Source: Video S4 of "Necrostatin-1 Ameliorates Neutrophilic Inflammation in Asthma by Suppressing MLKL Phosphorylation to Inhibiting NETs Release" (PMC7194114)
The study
The authors study neutrophil extracellular traps (NETs), webs of DNA and proteins released by neutrophils, in neutrophil-dominated asthma. They use patient sputum, a mouse model and cultured cells, and test necrostatin-1 (Nec-1), known as an inhibitor of the kinase RIPK1 and of necroptosis.

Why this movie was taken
It is one of four live-imaging conditions (control, PMA, PMA + 50 µM Nec-1, PMA + 100 µM Nec-1). By caption and file number this is PMA (25 nM) + Nec-1 (100 µM); no label in the frames confirms the treatment. The cells are neutrophils from the blood of healthy donors. PMA is a chemical used to induce NETs. Grey is the transmitted-light view; green is Sytox Green, a DNA dye that cannot cross an intact cell membrane. Single overlaid panel, imaged every 5 min for 4 h; the printed clock runs from 0:00:00 to 4:00:01. The methods say imaging began about 30 min after PMA was added. Scale bar 100 µm.

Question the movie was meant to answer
How do cell shape and Sytox Green staining change over time in neutrophils given PMA together with the higher dose of Nec-1?

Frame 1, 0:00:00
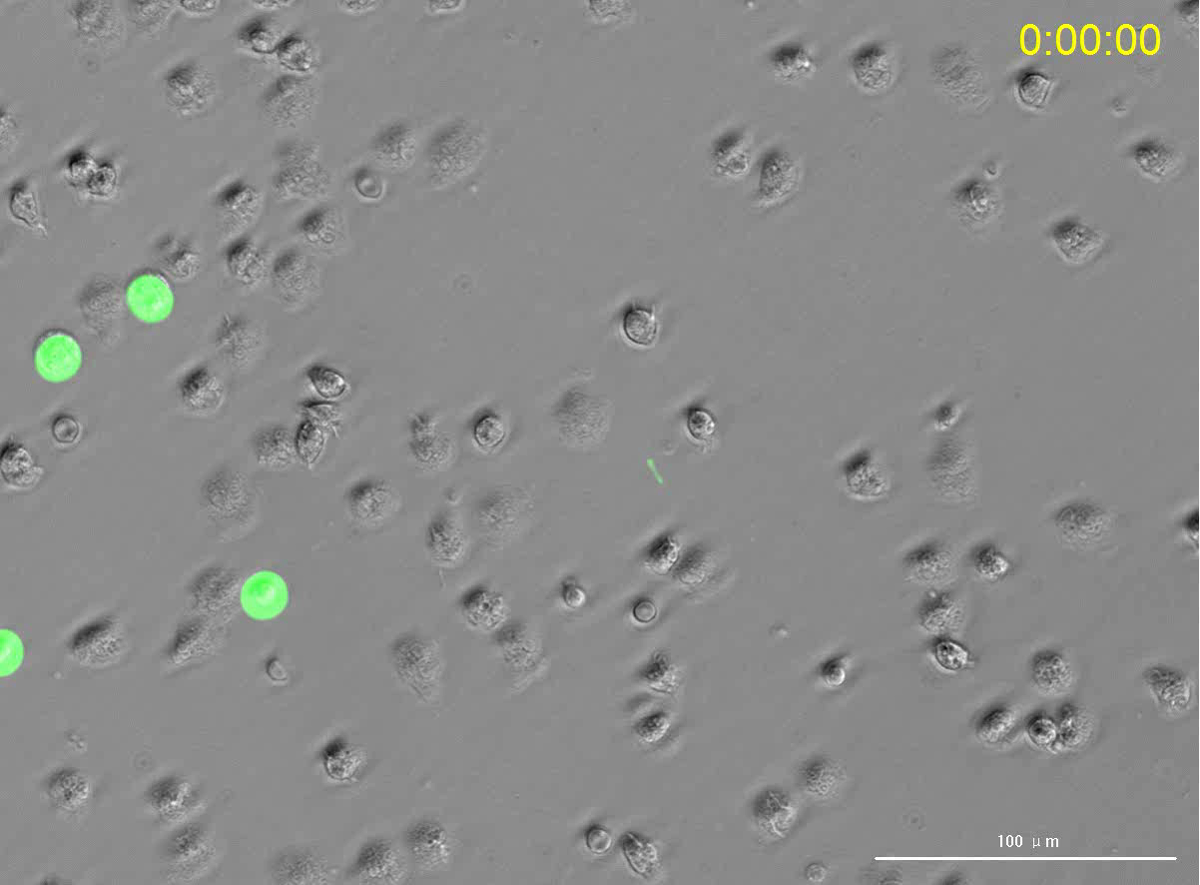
These are human blood neutrophils, short-lived phagocytes that carry a lobed nucleus and granules loaded with proteases and myeloperoxidase. PMA bypasses surface receptors and activates protein kinase C directly. In other work, this drives adhesion, degranulation and an NADPH oxidase burst; over the next few hours, elastase and myeloperoxidase help loosen the chromatin, the nuclear envelope fails, and the plasma membrane ruptures to release DNA as a NET. Nec-1 inhibits RIPK1, so the test is whether its higher dose changes that course. Sytox Green reports DNA only once the membrane is breached, so it marks lysis as well as NETs and cannot by itself identify the death pathway.

About 30 minutes after PMA, the population is activated but largely intact. Many neutrophils have flattened to roughly 15–20 µm across with granular surfaces, as expected of PMA-driven adhesion, while others remain compact and refractile; nearly all exclude Sytox. Four cells, one cut by the field edge, are already permeable. Their stain fills smooth round discs without spilled strands, so they are dead cells rather than evident NETs, possibly damaged during isolation. One short stained thread lies free between cells; it could be stray DNA or a fibre.

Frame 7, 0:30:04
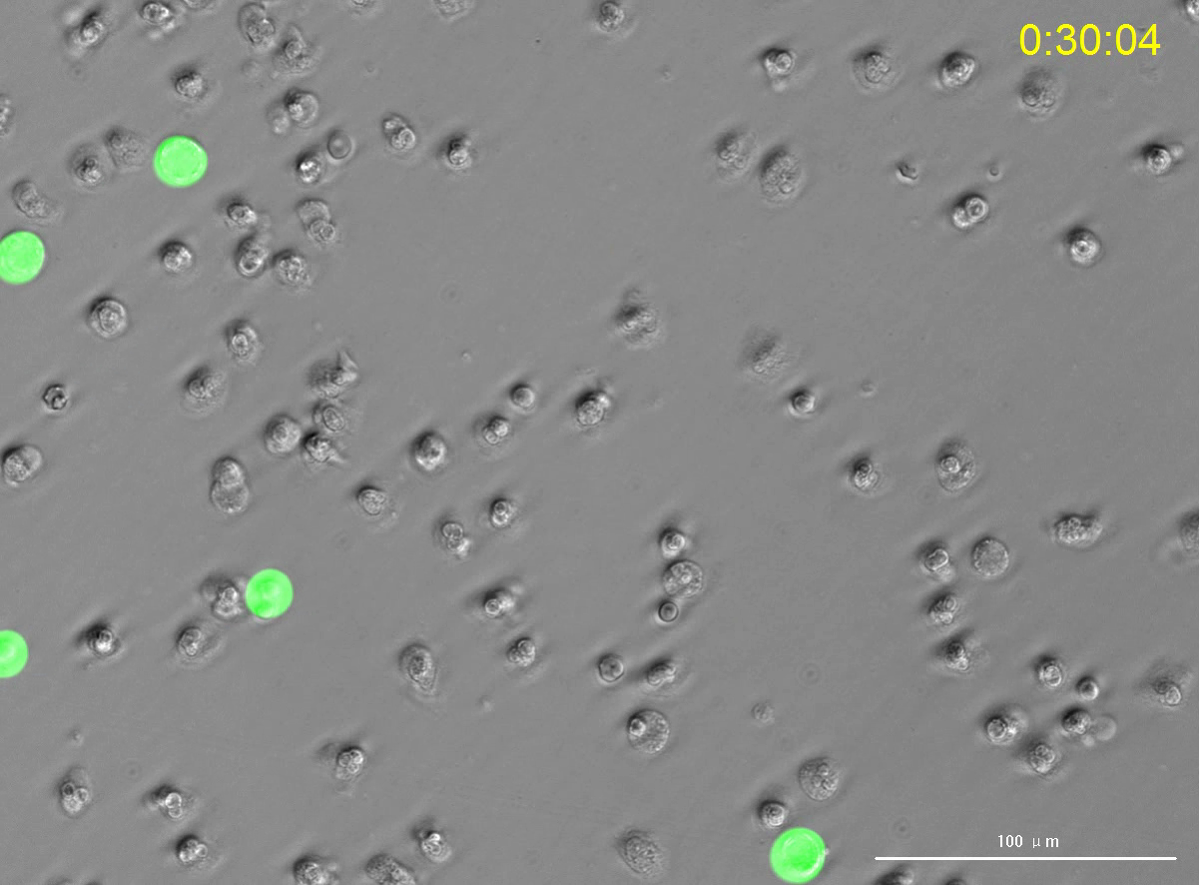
The neutrophils are giving up their spread, adherent shape and contracting, about an hour after PMA, while their membranes still hold. Most were broad and granular for the first ten minutes; from about 0:15 they retract into compact, refractile bodies, and some carry clear lobes or blebs. Probably the actin cortex and adhesions are being remodelled. In other work, PMA-treated neutrophils first flatten and later round up as F-actin is lost and chromatin expands before NET release (PMC6138659), but contraction alone could also mean detachment or another death route. Smooth round bodies now visible inside several cells could be delobulating nuclei or vacuoles; transmitted light cannot decide.

No cell that began intact in view has clearly become Sytox-positive. The fifth stained cell comes in at the field edge by 0:25, already permeable. Two of the original dead cells drift and look slightly larger, as swollen, loosely attached corpses would. Free stained fragments lie in a new place in each frame, two of them at 0:10, and are gone by 0:20, so they are floating pieces rather than an anchored NET.

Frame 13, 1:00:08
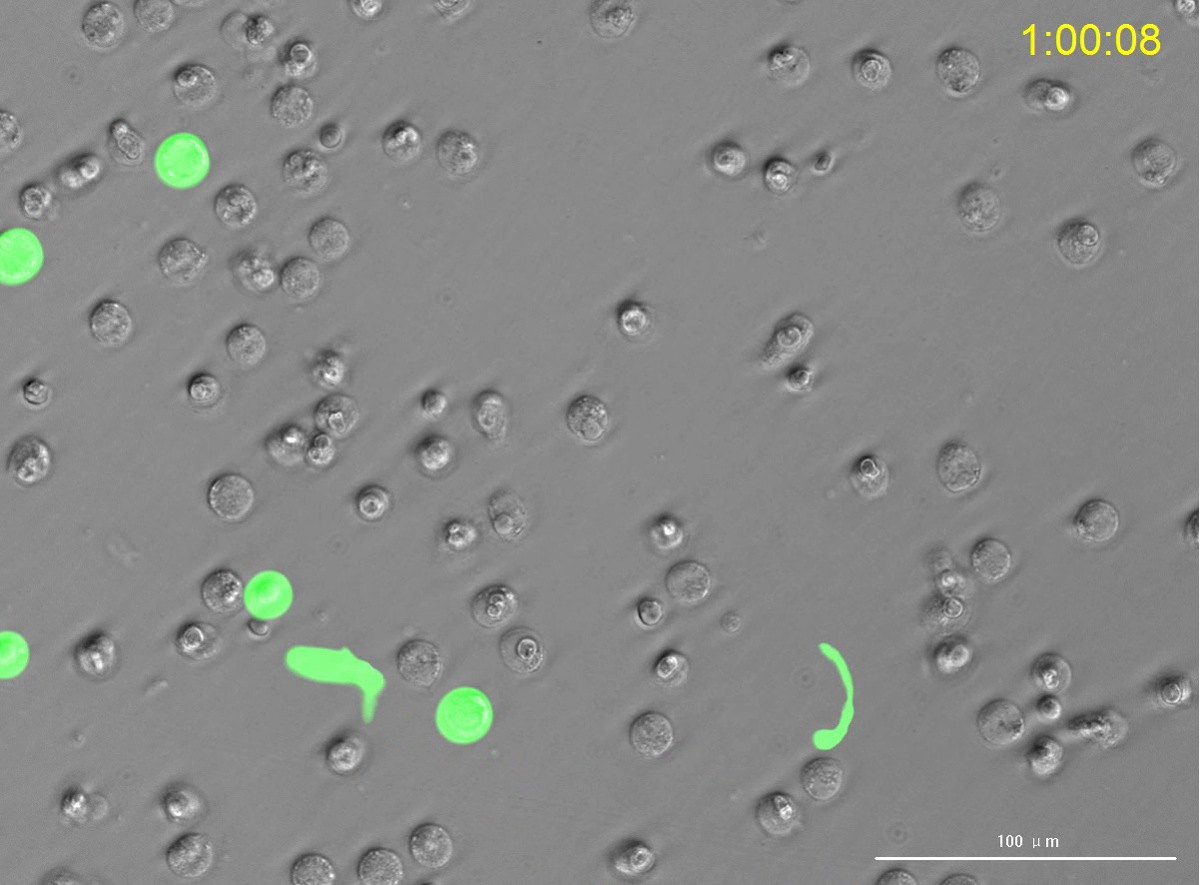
Around 90 minutes after PMA, many neutrophils reverse their earlier contraction. Compact, refractile bodies of about 10 µm become nearly circular, finely granular discs of about 15 µm, and many blebs and side lobes disappear. The change is gradual and unsynchronised, so some cells are still small and bright. Their smooth, even outlines lack a leading edge, so swelling with a slackening actin cortex seems more likely than renewed crawling, though flattening onto the substrate could look similar. Several cells keep one round internal body, while in others it fades into the granular interior. That would fit nuclear rounding and chromatin decondensation, but vacuoles remain possible.

The membranes still exclude Sytox: no resident neutrophil converts. One dead cell floats over 100 µm across the field. Two irregular, bending stained masses drift in from the field edge, at 0:40 and 0:55. They are probably released DNA, perhaps NET fragments, but their source cells, and so the process that released them, were never in view.

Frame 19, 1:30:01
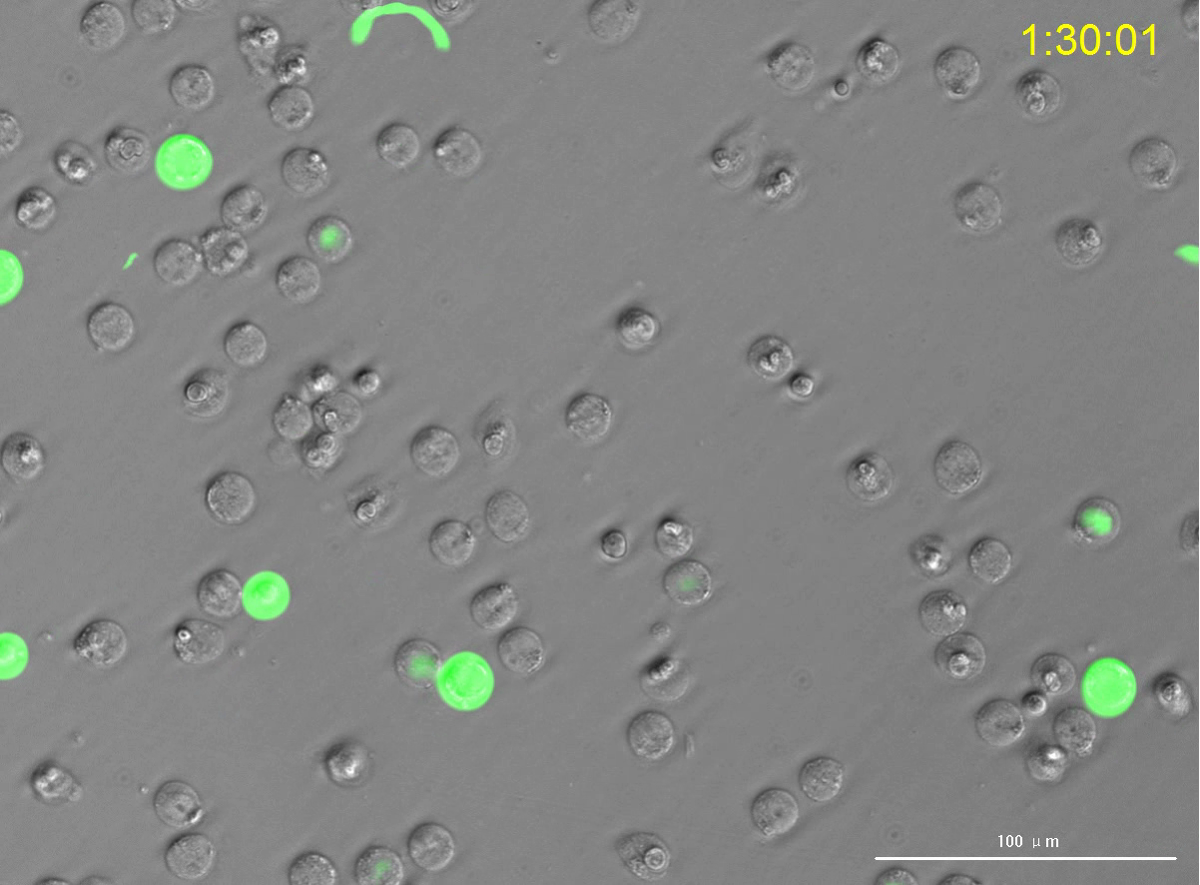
About two hours after PMA, the first resident neutrophils lose their membrane barrier, and they do so gradually. Five granular, rounded cells admit Sytox: one from about 1:20, two more by 1:25, and two faintly by 1:30. In the earlier ones the stain strengthens over 5–10 minutes as a soft internal patch, much dimmer than in the corpses, while the cell outline stays round. This suggests small leaks slowly admitting dye to softened or dispersing chromatin rather than sudden rupture. In other work on NETosis, the plasma membrane becomes progressively permeable before DNA is expelled, but necrotic lysis could begin the same way. None of these cells has released strands.

Most neighbours still exclude Sytox. More of them have become smooth, evenly granular discs with fading internal bodies, so swelling precedes leakage here. The branched and curved DNA masses bend, turn and drift, confirming that they are unanchored; another permeable corpse floats in at 1:05. None of these imports counts as local conversion.

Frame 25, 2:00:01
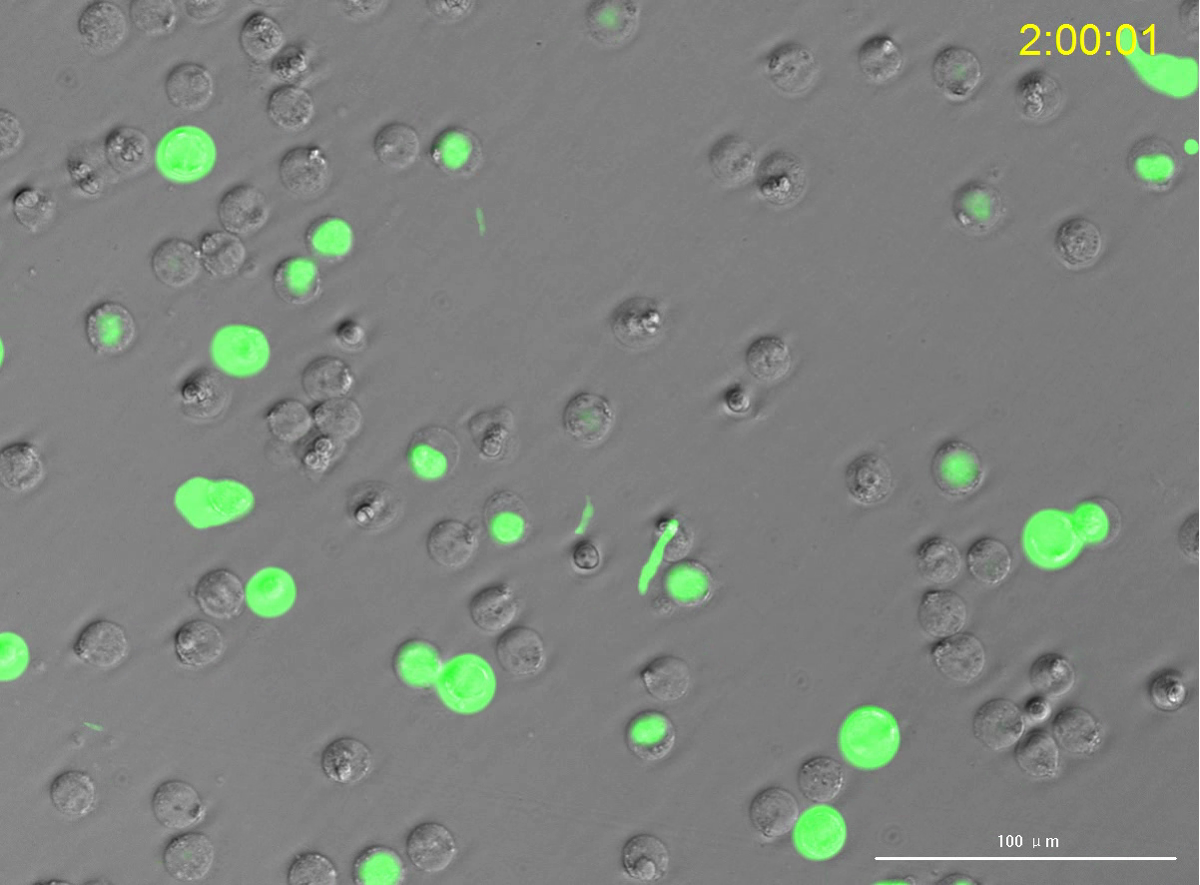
About 2.5 hours after PMA, permeabilisation is spreading through the population, cell by cell. The five earlier cells brighten, and about fourteen more residents admit Sytox, most starting as a dim patch that intensifies over 10–15 minutes. Their DNA often resolves into a compact, off-centre or bilobed body inside a pale, round cell outline, so in many leaking cells it still seems confined, probably to the nucleus, although a few patches remain diffuse.

Two residents change faster. One, unstained at 1:30, shows a bright 11 µm DNA body beside a pale cell remnant at 1:35, which swells to about 17 µm by 1:40. The other holds a faint internal trace at 1:45; at 1:50 an irregular DNA mass covers much of it and reaches past its outline, lengthening in place from about 19 to 27 µm by 2:00. That is probably local rupture with DNA spilling out. A drifting strand crosses one leaking cell at 1:55 and then separates, so that was not release.

Unstained neighbours keep swelling into smooth discs. In the PMA-only companion movie, three swollen residents have already burst by now into diffuse clouds about 30 µm wide, with no dim patch beforehand.

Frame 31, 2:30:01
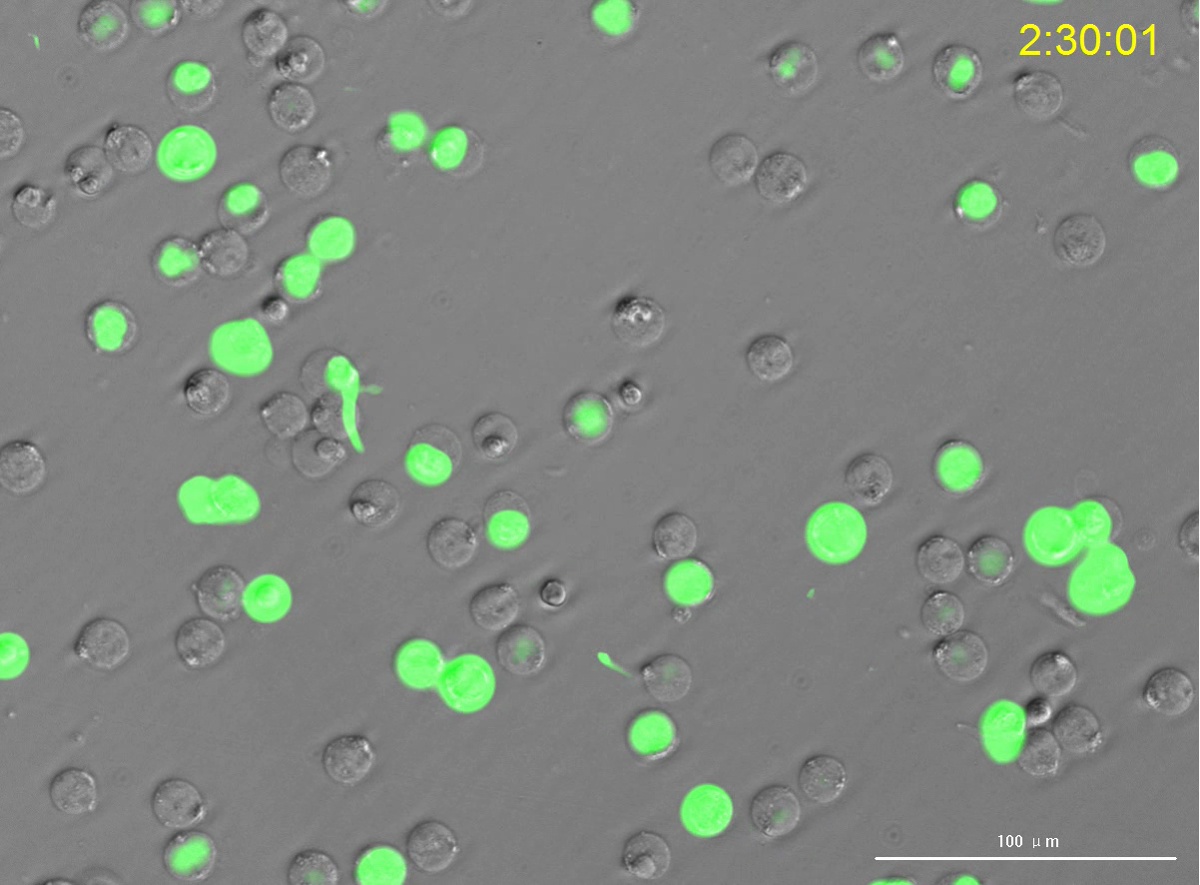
About three hours after PMA, permeabilisation keeps recruiting neutrophils, and DNA in many that leaked earlier now occupies more of the cell. Nearly twenty residents newly admit Sytox, mostly through the same slow, patchy start, so about half the population is now permeable. Bilobed or compact stained bodies become rounder and broader, probably as nuclei swell and chromatin loosens, although brighter stain also exaggerates size; several stay eccentric beside a pale cell body.

Two neutrophils collapse more sharply. One in a cluster holds a faint patch at 2:05–2:10, then DNA stain fills an oval of about 13 by 19 µm at 2:15 and 15 by 21 µm by 2:20, changing little afterwards. The other shows only a trace at 2:20–2:25; at 2:30 a bright DNA mass about 15 µm across bulges past its outline. Both suggest abrupt failure of internal and surface barriers, but with DNA held together rather than cast into strands.

The irregular mass from 1:50 has stayed put while free material drifts, which favours local rupture. The strand now crossing a leaking cell was floating nearby at 2:25, and a large mass entered from outside, so neither shows release here. Many swollen neighbours still exclude dye.

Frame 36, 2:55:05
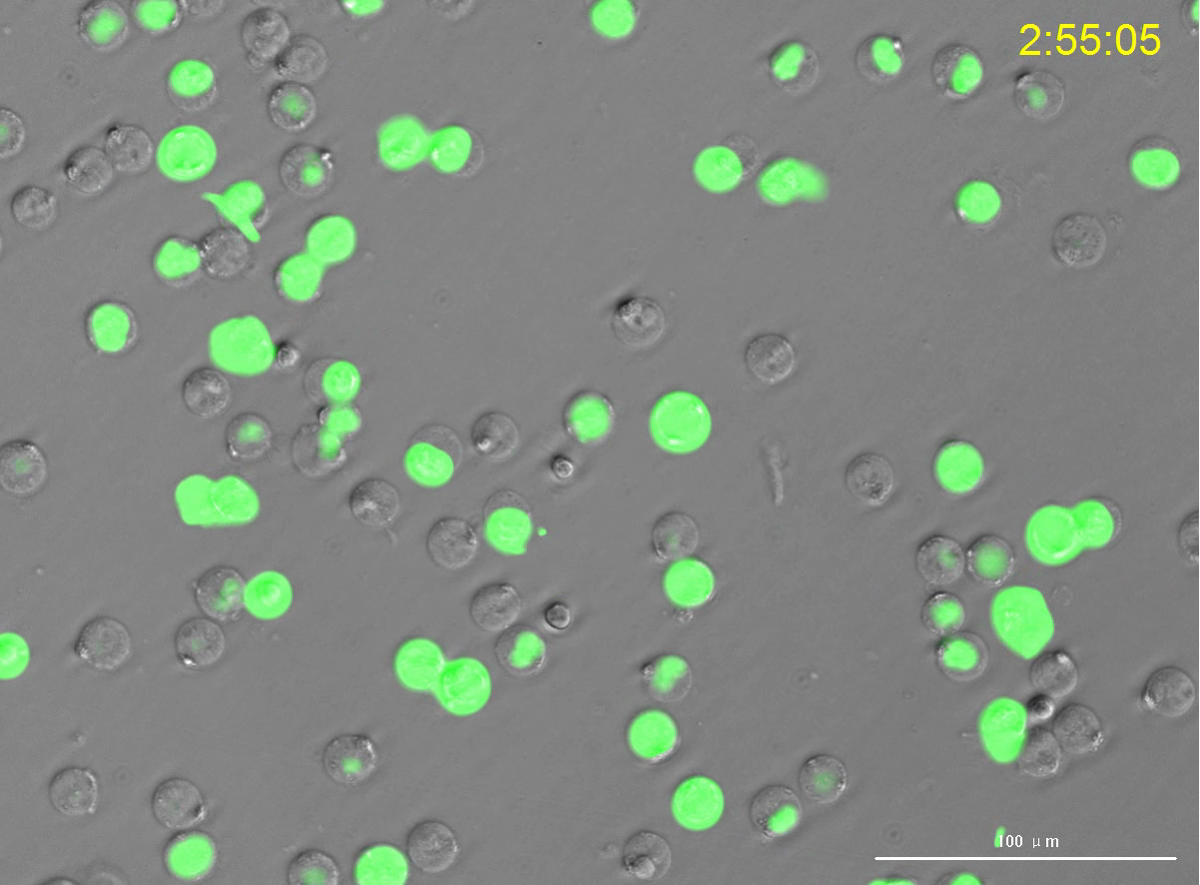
About 3 h 25 min after PMA, most neutrophils still leak slowly, but an adjacent pair now shows a faster, more disruptive route. Both cells excluded Sytox until 2:35. At 2:40 a faint signal appears at one cell's edge, and by 2:45 an irregular DNA mass, about 23 µm long, has replaced it, its blurred border reaching beyond the old outline on that same side. This is the best local candidate so far for membrane rupture with decondensed DNA spilling out, though it remains a short cloud, not a web. Its partner goes from a trace at 2:40–2:45 to a bright, rounded body by 2:50, displaced beside a pale cell remnant, as if a swollen nucleus were being pushed out. The DNA mass that bulged from another cell at 2:30 spreads over the old cell by 2:35, from about 160 to 230 µm² in five minutes.

About a dozen other residents newly leak or brighten gradually, their DNA still patchy or compact, while many swollen neighbours hold. The long strand has drifted onto another stained cell, so it is not that cell's release.

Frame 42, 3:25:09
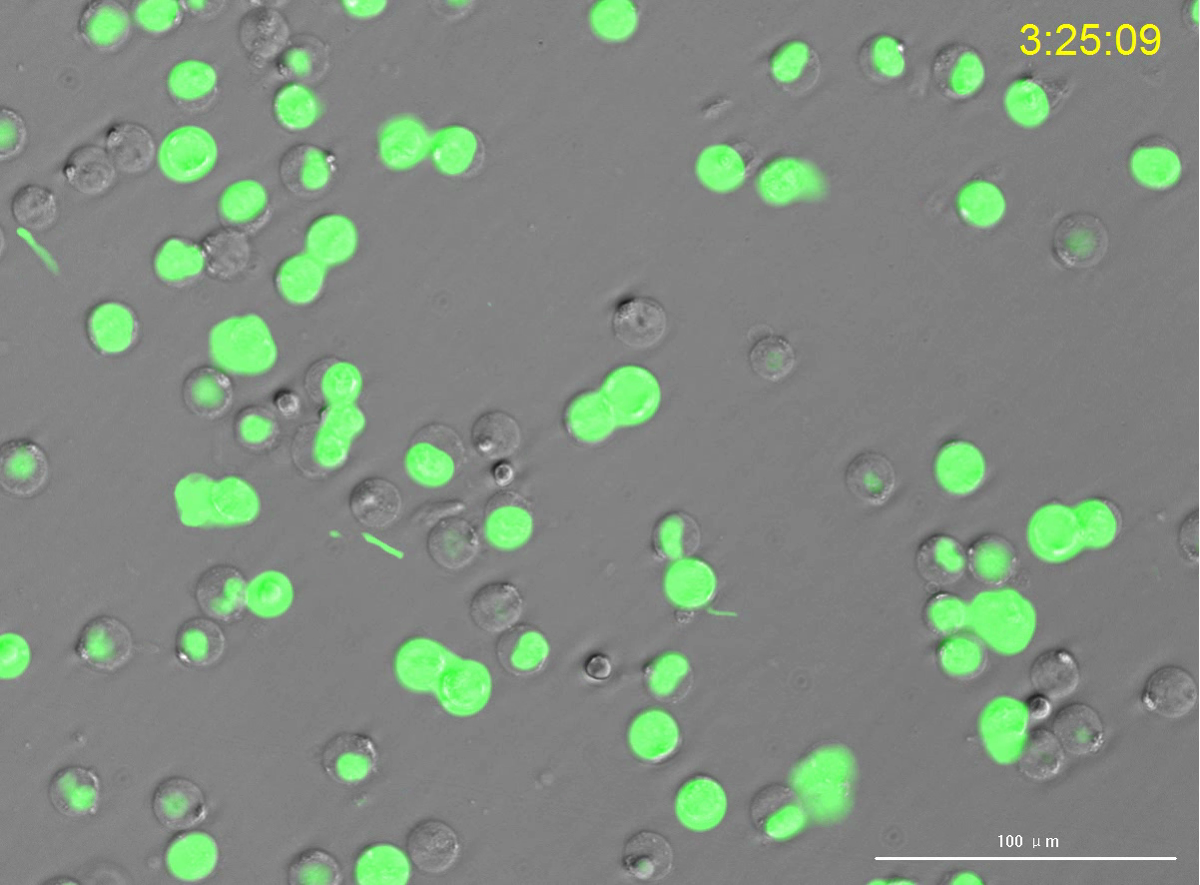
Nearly four hours after PMA, one neutrophil links the slow leak to sudden rupture. It held a faint central DNA patch inside a round outline through 3:10; by 3:15 a bright, blurred mass had replaced it, already about 21 by 29 µm and little larger by 3:25. Sytox signal rises about fifteenfold in that five-minute step, so most of its DNA had been poorly accessible while the cell only leaked. The plasma membrane probably leaked first, then gave way as swollen chromatin spilled out. This is the clearest local NET-like release yet, though a cloud without strands, and lytic bursting remains possible.

Most cells stop short of this. About ten more residents take up traces or brighten gradually, and several still show bent or bilobed DNA, so their membranes leak before the nucleus fully rounds. Two others jump from a dim patch to bright, compact DNA, at 3:00 with a short blurred plume past the outline, and at 3:05 beside a pale remnant. Around a dozen swollen cells still exclude dye.

The long strand has left its stained neighbour, confirming mere contact. The large corpses now touching leaking cells and the loose threads also drifted there.

